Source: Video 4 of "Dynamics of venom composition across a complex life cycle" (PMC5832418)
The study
The authors measure where and when toxin genes and proteins are made during the Nematostella life cycle, and put different life stages together with possible predators and prey to watch how the animals behave.

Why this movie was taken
It is one of the behaviour tests with the killifish Fundulus heteroclitus. Newly hatched fish larvae were placed with Nematostella planulae, the swimming, non-feeding larval stage, which are roughly spherical and about 250 µm across. According to the methods, such tests were done in wells of 24-well plates with 15 ‰ artificial sea water, with five fish larvae and dozens of planulae per well; the number of animals in this particular clip is not stated. There is a single view, with no fluorescent marker, printed clock or scale bar. The frame interval and playback speed are not given; many frames are repeats, and the last usable frame is very dark.

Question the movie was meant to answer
How does a Fundulus larva behave when it comes across Nematostella planulae, and what happens to the planulae?

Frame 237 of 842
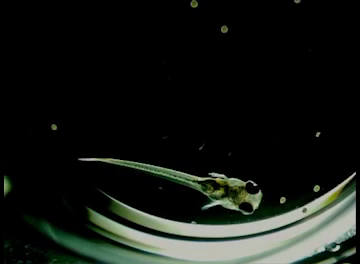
A visually hunting fish larva shares the water with small, soft-bodied planulae that might be its prey. Newly hatched killifish generally find food with their large eyes, steer with tail and pectoral fins, and take it by quickly opening the mouth to draw in water and prey. *Nematostella* planulae swim slowly with cilia, far too slowly to outrun a fish. From other work, planulae already carry stinging capsules (nematocysts) and make toxins, some differing from those of the adult, so their defence may be chemical or by stinging. The encounter tests whether the fish attacks, whether it swallows or rejects a planula, and whether the planula survives.

At this moment the fish is within striking range but has not visibly made contact. Its snout points toward the nearest planula, only about two to three planula diameters ahead, with more planulae just beyond. Its pectoral fins are out and its trunk is nearly straight, which fits hovering or slow approach, though one frame cannot show movement or intent. Most planulae are separate, smooth-edged and rounded, so they look intact; one irregular body farther off could be a misshapen planula or something else. Toxin release cannot be seen here.

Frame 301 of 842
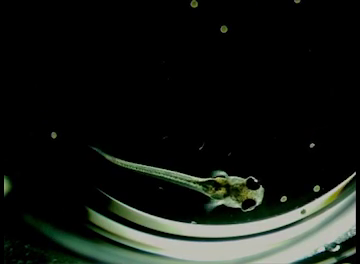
The fish larva holds its place for most of this interval, then begins to reorient toward the nearest planula. Its pectoral fins take turns extending and folding against the body while its trunk barely moves, so the earlier reading of hovering now has support from movement. Late in the interval the tail bends, both fins spread, and the head turns a few degrees, bringing the snout more nearly into line with the planula. The gap has hardly closed, and no bite is visible. In other larval fish, vision guides small tail and fin movements that aim the head before a strike; this is probably similar, though a simple steering correction is possible.

The nearest planula shifts only slightly and does not flee. Two others, including the irregular one, travel farther while some stay almost still, which suggests ciliary swimming, although currents from the fins could contribute. No planula is visibly damaged.

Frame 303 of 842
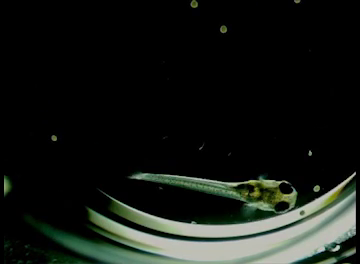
The fish larva strikes: it drives its head forward through the water where the nearest planula had been, and that planula is no longer visible. The advance is about a fifth of the fish's body length, much more than in the whole hovering phase. The tail swings back toward the body line and the pectoral fins look less spread, so the previous turn and tail bend now look like preparation for an attack. Trunk muscle probably powered the thrust.

The planula was most likely drawn into the mouth, as fish larvae generally combine a lunge with rapid expansion of the mouth cavity to suck in prey. However, the mouth opening cannot be seen from above, and the planula could be hidden under the head. The next planula ahead barely moves, while the irregular one shifts about a body width, by swimming or currents. Neither swallowing, rejection nor stinging can be judged yet.

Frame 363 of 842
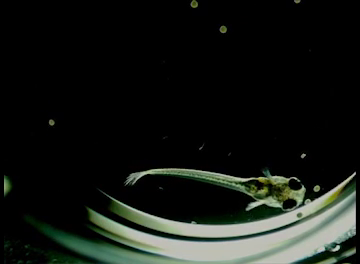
The fish most likely spits the captured planula back out. A rounded planula appears just ahead of the snout, in water that was empty moments earlier, while the next planula ahead stays in place, so the two are not being confused. A small bulge at the tip of the snout just beforehand fits jaw opening. The head was still creeping forward, not backing off, so simple uncovering of a planula hidden beneath it is less likely; this strengthens the capture reading. The fish then almost stops, its pectoral fins held out and tail fin curled, which probably brakes it.

Fish generally eject food by compressing the mouth cavity, driving water outward. Distasteful toxins or nematocyst stings could have triggered this, but size or texture could too. The expelled planula looks whole and rounded, but its survival is unproven. A planula far behind the fish keeps travelling steadily, supporting ciliary swimming.

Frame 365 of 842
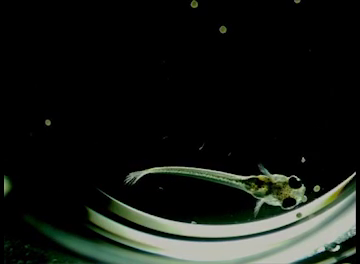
The fish still has the rejected planula at its mouth and may be sampling it a second time. The planula moves about half its own width and now touches or overlaps the snout tip. The head shifts slightly sideways in nearly the same direction, so the planula is moving with the head as much as toward it, while the next planula ahead stays still. Free swimmers far from the mouth jump several times their usual step together here, so the recording skips some time and this small shift need not have been quick. Weak suction from the mouth, water following the head, or the planula's own cilia could each explain it. In larval cichlids, spitting often leads to another attempt on the same prey (PMC12237402), but no gape is visible here.

The pectoral fins sweep outward, most clearly the one nearer the wall, while the tail keeps its curve. This fits braking or slight backing, probably driven by the fin muscles rather than the trunk.

The planula still looks rounded, but neither swallowing nor stinging is evident. The irregular body turns and drifts about half its own width or more, and the planula far behind the fish keeps travelling.

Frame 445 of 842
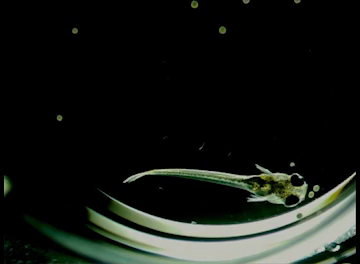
The fish makes no new lunge at the two planulae in front of its mouth, so at this point the encounter looks more like rejection than feeding. Early in the interval the sampled planula moves more than its own width away from the snout, across another short skip in the recording, and lies beside its untouched neighbour. It then edges back until it again touches the snout tip, and moves off once more. The possible second capture in the last note therefore did not end in swallowing: the fish either spat the planula out again or only touched it.

The fish hovers, its caudal fin narrowed and its pectoral fins making small strokes. Weak flow from breathing or fins, or the planula's own cilia, could rock it to and fro. Chemosensory or painful input from toxins or nematocysts could be suppressing another strike, but texture, size or a pause between attacks would look the same.

The rejected planula stays round and outwardly intact. It shifts by about half its width while its untouched neighbour hardly moves, so it is not obviously paralysed, though flow from the mouth could do the moving. The planula far behind the fish curves onto a new course, strengthening the case for ciliary swimming.

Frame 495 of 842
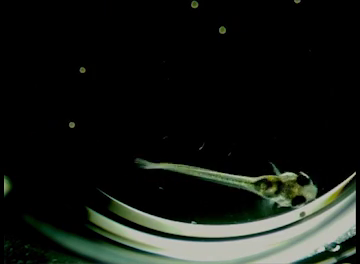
The fish strikes again, so my earlier view that it was leaving both planulae alone was premature. It hovers for most of the interval, creeping forward slightly while the sampled planula again comes to touch the snout. The pectoral fins then beat fast enough to blur, and the curled tail swings straight as the head thrusts over the spot where the sampled planula and its neighbour lay. The thrust is shorter than the first lunge, as expected for such close targets. The recording skips time just before and during it, since distant swimmers jump several times their usual step, so its true speed is unknown.

Neither planula is now visible. The snout looks broad and pale, which fits an expanding mouth drawing in one or both, but motion blur or a tilted head could look similar, and the head could simply be covering them. Swallowing is not shown. If the fish did retake the sampled planula, the first contact did not cause lasting avoidance.

The irregular body drifts to the eye and is then lost against the head. Far from the fish, one planula travels several body widths while others stay put, which fits ciliary swimming.

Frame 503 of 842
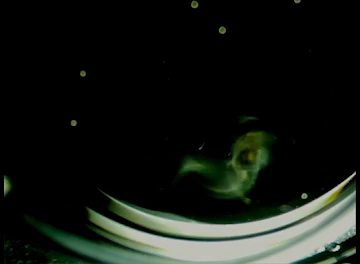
The fish breaks off the attack and turns sharply away from the planulae, much faster than any earlier steering. Its trunk bends strongly almost at once, then its body forms an S as the head swings away from the wall into open water. Distant planulae move only their usual small step meanwhile, so the turn really was fast. Trunk muscle firing mainly on one side, then the other, would produce this. In other fish, brainstem neurons such as Mauthner cells can trigger similar escape turns. A sting or toxin in the mouth could be the trigger here, but touching the wall or an ordinary turn is also possible.

The retreat exposes one round, outwardly intact planula within about half a body width of where the sampled one had been. It may have been spat out or only covered, and its survival is unproven. The neighbour that had lay beside it is no longer in its place, so one of the two is now unaccounted for: it could be in the mouth, under the fish or swept away. The exposed planula barely moves afterward, while another small body against the wall disappears and a faint smear appears nearby, probably that body carried in the wake.

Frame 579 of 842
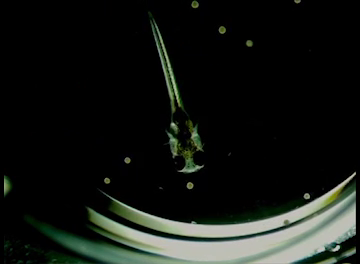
The fish completes the turn and resumes aiming at a planula, so the sharp turn did not lead to lasting avoidance. It first rolls onto its side, with a notch at the snout that may be an open mouth, then rights itself facing the wall and hovers. Tilt sensing by the inner ear, which drives righting in other fish, probably contributes.

During the roll two rounded bodies come into view near the snout. The bright one ahead continues the path of the smear swept along the wall and slows steadily, so it is most likely the wall planula carried in the wake rather than one just expelled. The other is dim, probably out of focus, and was not visible just before. It moves fast, then slows as it reaches the wall. It could be the planula missing since the strike, ejected or shed from under the head, or one lifted by the wake; skips in the recording leave this open.

The fish's pectoral fins make small strokes and the bent tail straightens. The snout stays aligned with the bright planula through its sideways drift, which suggests visual tracking. The gap roughly halves, mostly late in the interval, as the planula drifts closer and the head creeps forward; no strike is visible. The planula exposed earlier remains near the wall. One planula passes the tail and two others travel toward the wall while neighbours stay put, which favours ciliary swimming, although local wake could add to it.

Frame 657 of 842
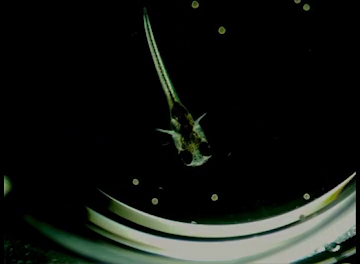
The fish stops closing on the planula and backs away a little, while keeping its head turned toward it. It first hovers with small fin strokes and the planula drifts slightly closer. The tip of the jaw then pushes out briefly beyond the snout, as in an opening mouth, while the planula is about a diameter or two away, and again as the head turns. This could be a weak snap, a breath or clearing of the mouth. Both pectoral fins spread and the whole body shifts backward by roughly one planula diameter. The trunk stays nearly straight, so the fins probably push water forward to drive the retreat, unlike the earlier trunk-powered turn.

The gap more than doubles, chiefly because the planula moves off by nearly four of its own diameters. The head swings several degrees after it, which strengthens the case for visual tracking. Earlier contact may have made the fish wary, but in larval cichlids swimming backward re-centres prey after a missed strike (PMC12237402), so distance correction is just as likely.

The planula stays round and intact-looking. Water driven by the fins or mouth could have pushed it, but two planulae off to one side and one behind the tail also travel while others stay put, so ciliary swimming may contribute. The recording skips time in places, so speeds are uncertain. No capture, swallowing or stinging is visible.

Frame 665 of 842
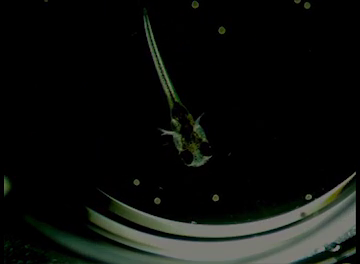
The fish has ended its retreat and holds station, neither closing on a planula nor moving farther away. Its snout and trunk stay in place while one pectoral fin folds partway and opens again, and the other draws in slightly. These small strokes probably cancel drift, as in the earlier hovering. The uniform dimming is a fade in the recording, not a change in the animals.

The four planulae between the fish and the wall all shift the same way, by up to about a third of their width, while two near the tail stay put. The shared direction favours a weak current, perhaps left by the backing fins, although cilia could add to the unequal distances.

The planulae in view remain round and outwardly intact. So far the fish has struck repeatedly and probably rejected at least one planula, with no swallowing demonstrated. Toxins or stings could explain this, but the movie cannot separate them from texture, size or low motivation, nor prove that the handled planula survived.

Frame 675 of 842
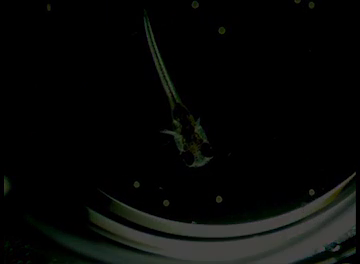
The fish continues to hold station without renewing its attack: snout, trunk and tail stay in place while both pectoral fins make small strokes, the one on the side away from the nearer planulae ending partly folded. Fin muscles probably supply just enough thrust to cancel drift, with the trunk muscles used for lunging quiet. So brief a pause cannot separate learned avoidance from an ordinary gap between strikes.

The planulae now travel unequally and in different directions, so the shared current I favoured in the last note explains less than I suggested. One near the wall moves more than its own width while its closest neighbour shifts only about a third as far on a different heading; another moves along the wall. Beyond the tail, an elongated body, probably a planula, swims or drifts farther into view while two rounded ones stay put. Ciliary swimming best fits this mixture, although uneven flow along the curved wall could contribute. No visible planula looks damaged, but the handled one cannot be identified with certainty.

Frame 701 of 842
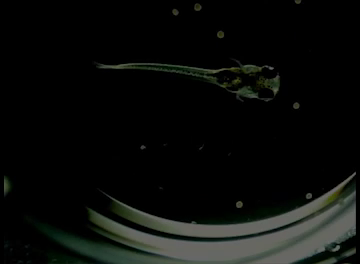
The fish, perhaps the same individual, is again hovering near a planula, but the movie fades out and reopens on a second sequence here, so the turn and swim that brought it to this position were not recorded. Fixed specks and the wall show it is the same well.

In the new sequence snout and trunk hold still while the pectoral fin on the side away from the nearest planula sweeps out and the tail fin spreads, probably to hold position. That planula lies about three diameters away, ahead and to one side; no strike is visible.

Fewer rounded planulae are in view, two having gone from near the wall, but they could have swum, drifted or been eaten during the missing time. The small irregular pieces beyond the fish's flank are not remains of an attack: most lay in exactly the same places before the first strike, so they are probably settled debris. Only one of them is new here, and it may be the irregular body seen earlier beside the fish's head or another stray. The rounded planulae still look intact.

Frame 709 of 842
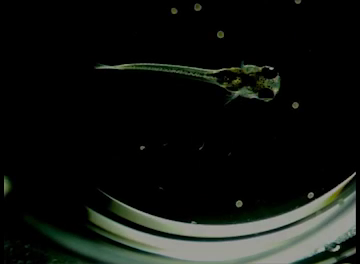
The fish keeps hovering and makes no move on the nearest planula. Its snout and trunk stay in place while the pectoral fins work in turn: the fin on the side away from that planula folds in from its spread position, then the fin on the planula's side sweeps out, and the tail tip shifts only slightly. Fin muscles probably balance small drifts this way. In zebrafish larvae, pectoral fin beats also renew water along the skin (PMC4097112), so respiration may add to the motive. Waiting near possible prey fits caution or simply low motivation to feed.

Two widely separated planulae, one near the wall and one beyond the fish's flank, move about a third of their width in different directions while close neighbours hardly shift, again favouring ciliary swimming. All rounded planulae look intact. Most of the irregular pieces do not move at all, as expected for debris resting on the well floor. One shifts and turns slightly, and could be a small swimmer or a loose fragment.

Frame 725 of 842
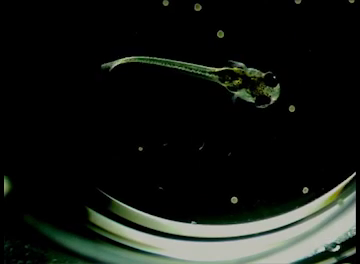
The fish stops merely hovering and turns its head toward the nearest planula, so the simple lack of feeding motivation I suggested last time now fits less well. The tail tip bends first, toward the planula's side; the curve then spreads forward and the head swings several degrees the same way. Meanwhile the pectoral fin on that side folds back, and the opposite fin sweeps back later. Trunk muscle contracting more on the planula's side probably makes the bend. Zebrafish larvae use similar one-sided tail bends to aim at prey, so this may be visual targeting, although routine steering is possible. The head hardly advances and no strike follows.

The planula moves about half its width before the head turns, then drifts slightly toward the wall, looking intact. One beyond the fish's back travels nearly two widths while neighbours stay still, and one near the wall changes course; both favour ciliary swimming. The small irregular body turns and looks rounder, while the settled pieces stay put.

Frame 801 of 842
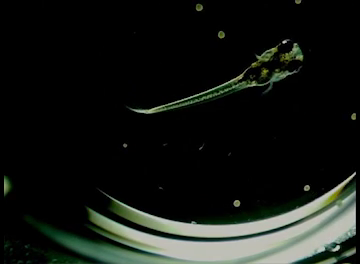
The fish strikes the planula it had turned toward, very probably spits it out, then swings away, so the earlier head turn now looks like visual aiming rather than routine steering. The head first creeps up until the snout almost touches the planula, then draws back slightly while the planula moves farther off. The tail bends strongly and the fish closes in two steps: a swim that brings the snout to within about one or two diameters, then a lunge over the planula. Together they cover about a fifth of its length, and the planula disappears.

The head stays in place, still pointing forward, and no planula is visible near it. A round planula then appears about two and a half diameters ahead of the snout, and only afterward does the head swing away from the wall. Because the head had neither advanced nor retreated, pushing or simple uncovering fits poorly; water expelled from the mouth explains it best, although the recording skips some time here and another planula could have entered. The fish then hovers with small fin strokes as the planula moves away. Toxin or sting could prompt such rejection; neither can be seen.

The planula looks intact, but drift could explain its movement, so survival is unproven. Two planulae near the wall follow looping paths, strengthening the case for ciliary swimming.

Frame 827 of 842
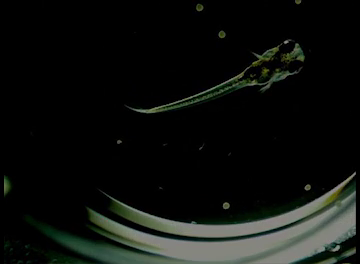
The fish ends the sequence hovering, without pursuing the probably rejected planula, which leaves the field early in the interval and so cannot be followed for survival. Its snout and trunk scarcely move while both pectoral fins keep folding and spreading, so fin muscles are probably trimming position with trunk muscle quiet, as before. No planula lies directly ahead in view, so this quiet spell may reflect lack of a target as much as aversion.

The planulae near the wall give the clearest sign yet of self-propulsion. One completes a small loop back almost to its starting point, while its neighbour arcs more than its own width away; two beyond the fish's back hardly shift. A shared current would not easily produce this, so cilia are probably driving them. The small irregular body also travels and changes outline, perhaps by turning.

Across the clip, planulae are struck repeatedly and probably spat out at least once, with no swallowing shown. That fits an unpalatable or stinging larva, but the cause of rejection remains unseen.

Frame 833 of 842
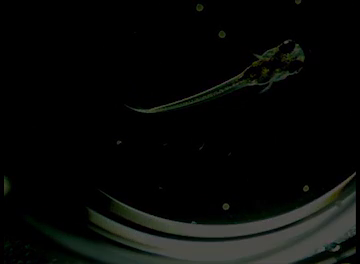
The fish stays in place to the end, with no new strike or escape. Its snout, trunk and tail hold still while only the pectoral fins move: one draws in slightly toward the body and the other swings to a new angle. Fin muscles are probably still trimming position, with the swimming muscles of the trunk quiet. No planula lies directly ahead in view, so this brief calm is not evidence of learned avoidance.

Of the two planulae near the wall, one moves about a third of its width and its neighbour much less, in roughly similar directions, while those beyond the fish's back stay put. Cilia could explain the unequal travel, but over so short a step a weak local current would look the same, so the earlier looping paths remain the better evidence for swimming. The visible planulae still look round and intact as the clip fades out, but the probably rejected one is out of view and its survival remains unknown.

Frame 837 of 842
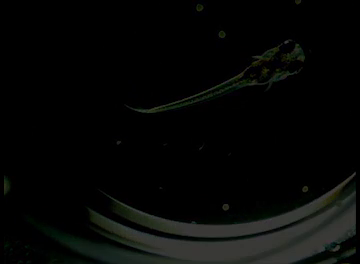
The fish keeps holding station as the clip fades: its snout, trunk and tail stay in place while both pectoral fins change angle. The fin on the wall side swings a little forward and curves, and the opposite one shifts slightly back toward the body. Water resistance probably bends the flexible fin during its stroke. The fin muscles therefore seem to be still active, while the trunk muscles that powered the strikes show no sign of contracting.

The two planulae near the wall creep a small fraction of their width in roughly the same direction, toward the wall, and those beyond the fish's back stay put. This is too little to tell ciliary swimming from a weak current. The planulae still in view look round, but the fading light hides fine surface damage. This interval adds no evidence about why planulae were probably rejected, or whether the handled ones survived.

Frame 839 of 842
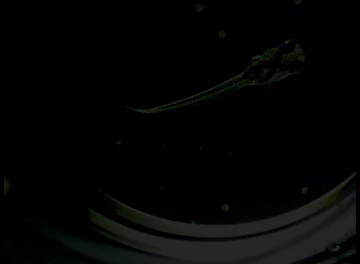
The fish is still holding station and makes no new strike: snout, trunk and tail tip stay in place, and only the pectoral fins change. The fin on the side away from the wall now looks rounder and closer to the trunk, and the wall-side fin looks straighter. This fits another small trimming stroke by the fin muscles, with the trunk muscles quiet, although the deepening fade makes fin outlines unreliable.

The planulae hardly move. One near the wall shifts about a tenth of its width and its neighbour even less, too little to tell cilia from current, and those beyond the fish's back stay put. All still look round.

This brief calm adds nothing on why planulae were probably rejected. The clip shows repeated strikes without demonstrated swallowing, and leaves both the role of toxin or stings and the handled planulae's survival open.

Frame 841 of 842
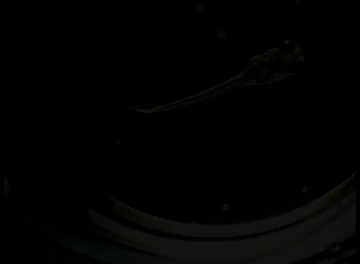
The fish and planulae do not visibly change before the image goes almost black. The fish's snout, trunk and tail tip keep their positions, so it neither strikes nor leaves. Its pectoral fins are now too faint to show whether it is still trimming its position, and the small fin stroke I inferred in the last note is only weakly supported for the same reason.

The two planulae near the wall and those beyond the fish's back stay put. Their rougher outlines come from the fade and compression, so they are not evidence of tissue damage.

So short a still period does not show that the fish has learned to avoid planulae. The case for unpalatability still rests on the earlier strikes and probable spitting out. Whether toxin, stings, texture or size caused rejection, and whether the handled planulae survived, remains unresolved.

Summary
A visually hunting killifish larva tests slow, soft-bodied planulae as possible food. Pectoral fin strokes hold and trim its position, tail bends aim the head, and trunk muscle probably powers each lunge. Times are frame numbers: the real interval is unknown, and the footage skips time unevenly, because distant swimmers sometimes all jump several times their usual step.

The fish hovered and aimed (237–301), struck (303), and most likely spat a planula out (363). The planula rocked to and from the snout (365–445) until the fish struck again (by 495) and turned away sharply (503). One of the two planulae before its mouth was then missing; a dim round body that appeared during the roll (before 579) may be it. The fish aimed at another planula (579), probably one swept along by its wake, then backed a little (657). After a cut (by 701), a fish in the same well turned toward a planula (725), struck, and very probably ejected it (by 801), then hovered until the fade (841).

Planulae crossed open water or looped, probably by cilia, and stayed outwardly round. Most small irregular pieces lay in place before any recorded strike, so they are probably settled debris.

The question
The movie answers partly. The fish actively attacks planulae, with strikes at 303, by 495 and between 725 and 801, and it seems to reject rather than eat them. Two events are the best evidence. Before 363 a round planula appears at the tip of an advancing snout. Before 801 one appears ahead of a snout that has stayed in place after a lunge, and only then does the fish turn. Expulsion is inferred, because the inside of the mouth cannot be seen. In the companion movie with eggs, labelled by the authors as swallowing and ejection, a larva takes an egg in and out of its mouth several times before turning away, so repeated mouthing before rejection is not peculiar to planulae.

Swallowing is never shown but cannot be excluded, especially around 495 and during the cut. Planulae seen after strikes look whole at 445, 503 and 801, but none can be followed long enough to prove survival. The movie does not show why they were rejected: toxin, stings, texture and size all remain possible.

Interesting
1. Striking resumed after probable rejection (363, then 495; 579 shows renewed aiming). Sampling may not teach quick avoidance, or the deterrent may be mild. Spitting can also be part of handling food: larval cichlids often spit prey out and hunt it again (PMC12237402). Confidence is moderate for repeated strikes, low for the reason. Test: count strikes by identified fish over successive offers of planulae, palatable prey of similar size, and toxin-coated prey.

2. The fish turned sharply after the second attack (503), yet between 579 and 657 it pushed out its jaw tip and backed slowly with its fins while still facing a planula. These could be an escape-like response and cautious inspection. Confidence is moderate for the movements, low for their causes. Test: film mouth and body at high speed with planulae whose toxin expression or nematocyst discharge is reduced.

3. Two planulae moved only about one body width from 237 to 841, across the cut, while others travelled or looped (801–827). They may differ in age, ciliary activity or contact with a surface. Confidence is high for the different movement, low for the explanation. Test: track staged planulae without fish, image their cilia, then compare how often fish attack moving and still ones.

